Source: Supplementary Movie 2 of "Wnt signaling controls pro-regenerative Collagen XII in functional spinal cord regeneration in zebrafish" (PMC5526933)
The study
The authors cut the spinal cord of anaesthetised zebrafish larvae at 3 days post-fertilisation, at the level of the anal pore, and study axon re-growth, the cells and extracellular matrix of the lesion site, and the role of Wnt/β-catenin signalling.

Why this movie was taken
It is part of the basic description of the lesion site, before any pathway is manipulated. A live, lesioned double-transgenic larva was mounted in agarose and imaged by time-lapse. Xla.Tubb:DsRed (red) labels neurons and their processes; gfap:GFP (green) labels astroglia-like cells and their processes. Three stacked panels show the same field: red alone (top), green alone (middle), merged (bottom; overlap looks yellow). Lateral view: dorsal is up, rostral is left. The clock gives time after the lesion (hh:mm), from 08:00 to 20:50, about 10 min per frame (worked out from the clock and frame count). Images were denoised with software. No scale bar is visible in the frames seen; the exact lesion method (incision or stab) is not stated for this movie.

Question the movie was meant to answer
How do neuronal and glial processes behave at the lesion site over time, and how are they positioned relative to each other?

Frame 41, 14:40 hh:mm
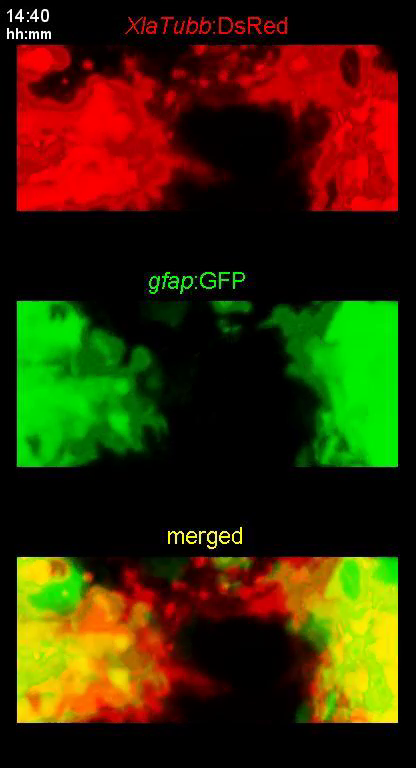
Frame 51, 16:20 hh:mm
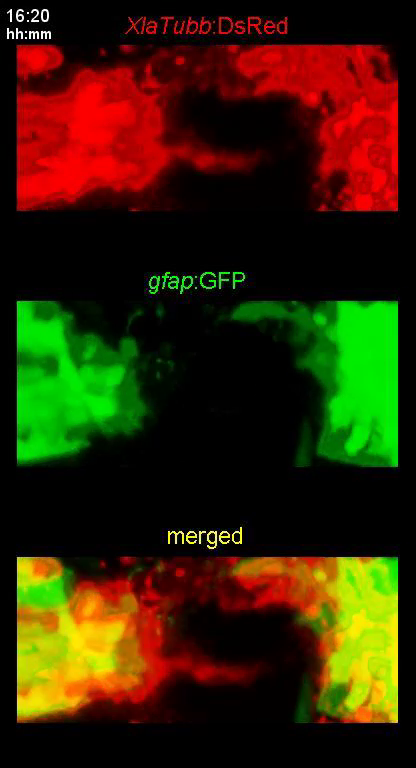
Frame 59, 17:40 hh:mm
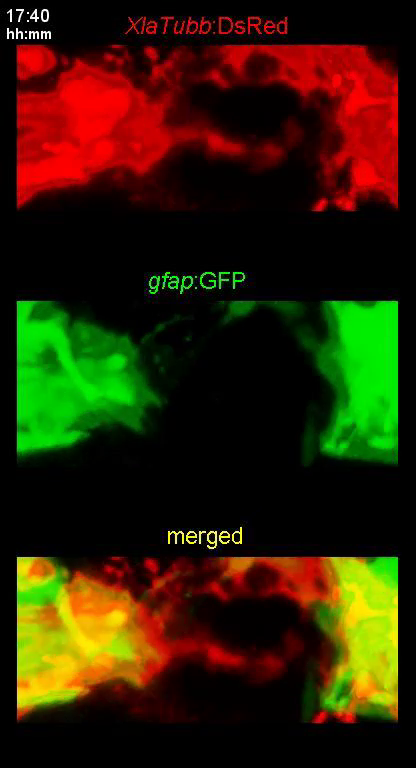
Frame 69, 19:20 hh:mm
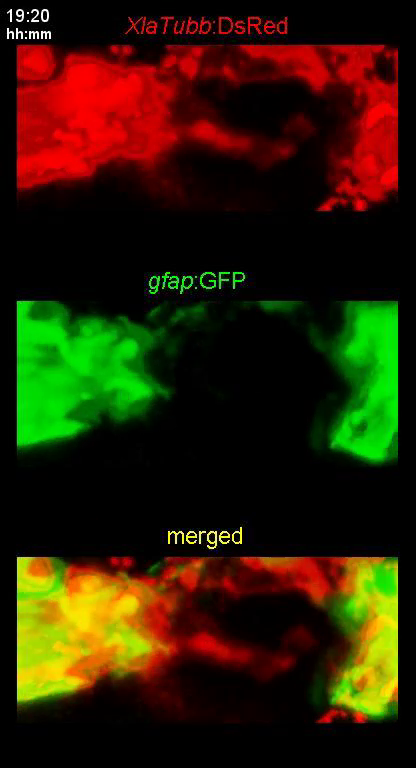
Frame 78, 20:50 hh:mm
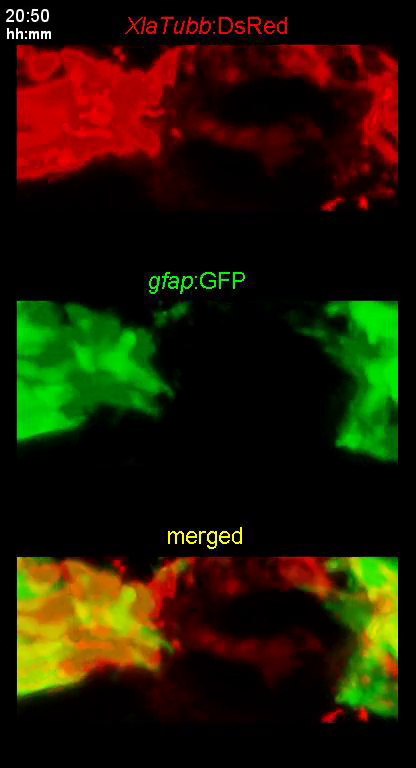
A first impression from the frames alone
Neuronal bundle crosses most of the core ahead of any detectable gfap:GFP process. Seen: a DsRed process lengthens from the arrowed spike at 13:50 to span most of the core by about 17:40. The GFP panel is essentially dark along its path, and rostral glial points stay at its base. Known: glial bridges that axons can cross are described in fish cord repair. Inference: a gfap:GFP-positive scaffold is not needed along this path, so the substrate is probably unlabelled cells or matrix. This is the main result of the movie and fits its stated purpose, so it is important but not unexpected.

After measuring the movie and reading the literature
Nerve fibres enter the wound before glia
In this cut larval zebrafish spinal cord, a bundle of nerve fibres grows most of the way across the wound while the labelled glia stay near its base, as the source paper already reports, counts in many fish and tests by removing glia.

Two things cannot be tested in this movie: whether axons need glia, and what they grow on. What can be tested is order in space and time, in one larva here and one in Supplementary Movie 1.

A red neuronal bundle leaves the rostral stump ventrally and heads caudally. Its tip moves from x=198 at frame 36 to x=284 at frame 57 from a nearly fixed base, covering about 72% of the red-to-red gap. The first reader's description therefore holds. The gap widens as the caudal edge recedes, and a join to the caudal side is not established, since the best red path falls to 4-38 display levels.

The glial edge stays near the base of the bundle, at x=155-179 in 33 of 33 arrow-free frames. A thin dorsal glial strand in the same movie reads about 28-49 levels, so a similar strand on the bundle would have been seen. The path is not perfectly dark. In frames 34-37 a faint speck of 5-9 levels lies just ahead of the tip and drifts back until red reaches its position by frame 42-43; ahead of the tip there is nothing above 3 levels in 12 of 12 measured frames from 38 to 52. From 51 to 71 weak patchy green lies on the bundle but not beside it. These may be fine glia, fragments, bleed-through or compression; the denoised display cannot decide.

In Supplementary Movie 1, with another glial reporter, green on the crossing process averages at most 1 level in 4 of 4 frames, while a region with thin glia nearby reaches 32-73. The pattern is thus seen in 2 of 2 larvae.

That a glial scaffold is unnecessary comes from the paper's ablation, where axonal bridging did not fall. Matrix as substrate comes from apposition in fixed tissue, which is association. The authors keep the caveat that fine processes may have escaped detection, the point a referee pressed.

None of this is new. The movie is titled for it, Fig. 1 shows and counts it, and the text gives 49-53% of fascicles without detectable glia and 57% axonal against 36% glial bridges at one day. Supplementary Figs 1 and 7 add the axon time course and late glial bridging but no contrary order. The observation is real, the interpretation is partly supported, and it belongs to the source paper.

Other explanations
1. A fine glial process lies along the bundle, below display level. For: cytoplasmic GFP, denoising, the speck ahead of the tip in frames 34-37 and the faint on-bundle green in 51-71; a referee raised it. Against: no green >3 ahead of the tip in 12 of 12 measured frames from 38 to 52; near zero on the bundle in 48-50; no effect of ablation on bridging. About 20% that some fine process is present; about 5% that it led the axons.
2. The later green is bleed-through or compression. For: very weak, patchy, blocky, only on red. Against bleed-through: equally red bundle in 48-50 shows almost none; 16-41% of bright dorsal red pixels show no green. Undecided.
3. The speck is a drifting cell fragment. For: isolated, moves about 20 px against the growth direction. Likely, but not tested.
4. The bundle drifts into focus instead of growing. Against: steady tip advance from a fixed base. About 5%; no z-stack to test it.

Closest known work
Nearest, opened: PMC5526933, the source paper: same movie, same claim, more fish, plus ablation. Left as new: nothing beyond my pixel tracking and the faint green signals, which are unresolved. PMC9489991 (opened in part): review of larval repair, says glial bridging may be correlated with, but not absolutely required for, axon regrowth. PMC3025934 (opened in part): newt axons grow ahead of the ependymal tube but with meningeal cells, matrix and glial processes. PMC6491705 (abstract only): axons extend along glial bridges in zebrafish, the contrary view. PMC6220182 and PMC7272344 seen in search, not opened.

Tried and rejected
Panel misregistration: rejected (offsets 512 and 256 px, correlations 0.997 and 0.999). Repeated frames: no consecutive frames identical. My first arrow mask was too loose and flagged every frame, so a check's on/off numbers are replaced by a check, where arrows are limited to frames 36, 37, 44-47, 64, 65, 76 and 77. My earlier statement that green appears only after the bundle was present is withdrawn because of the frame 34-37 speck. Firm caudal contact: not established. Searches for an independent time-lapse of this event found none.

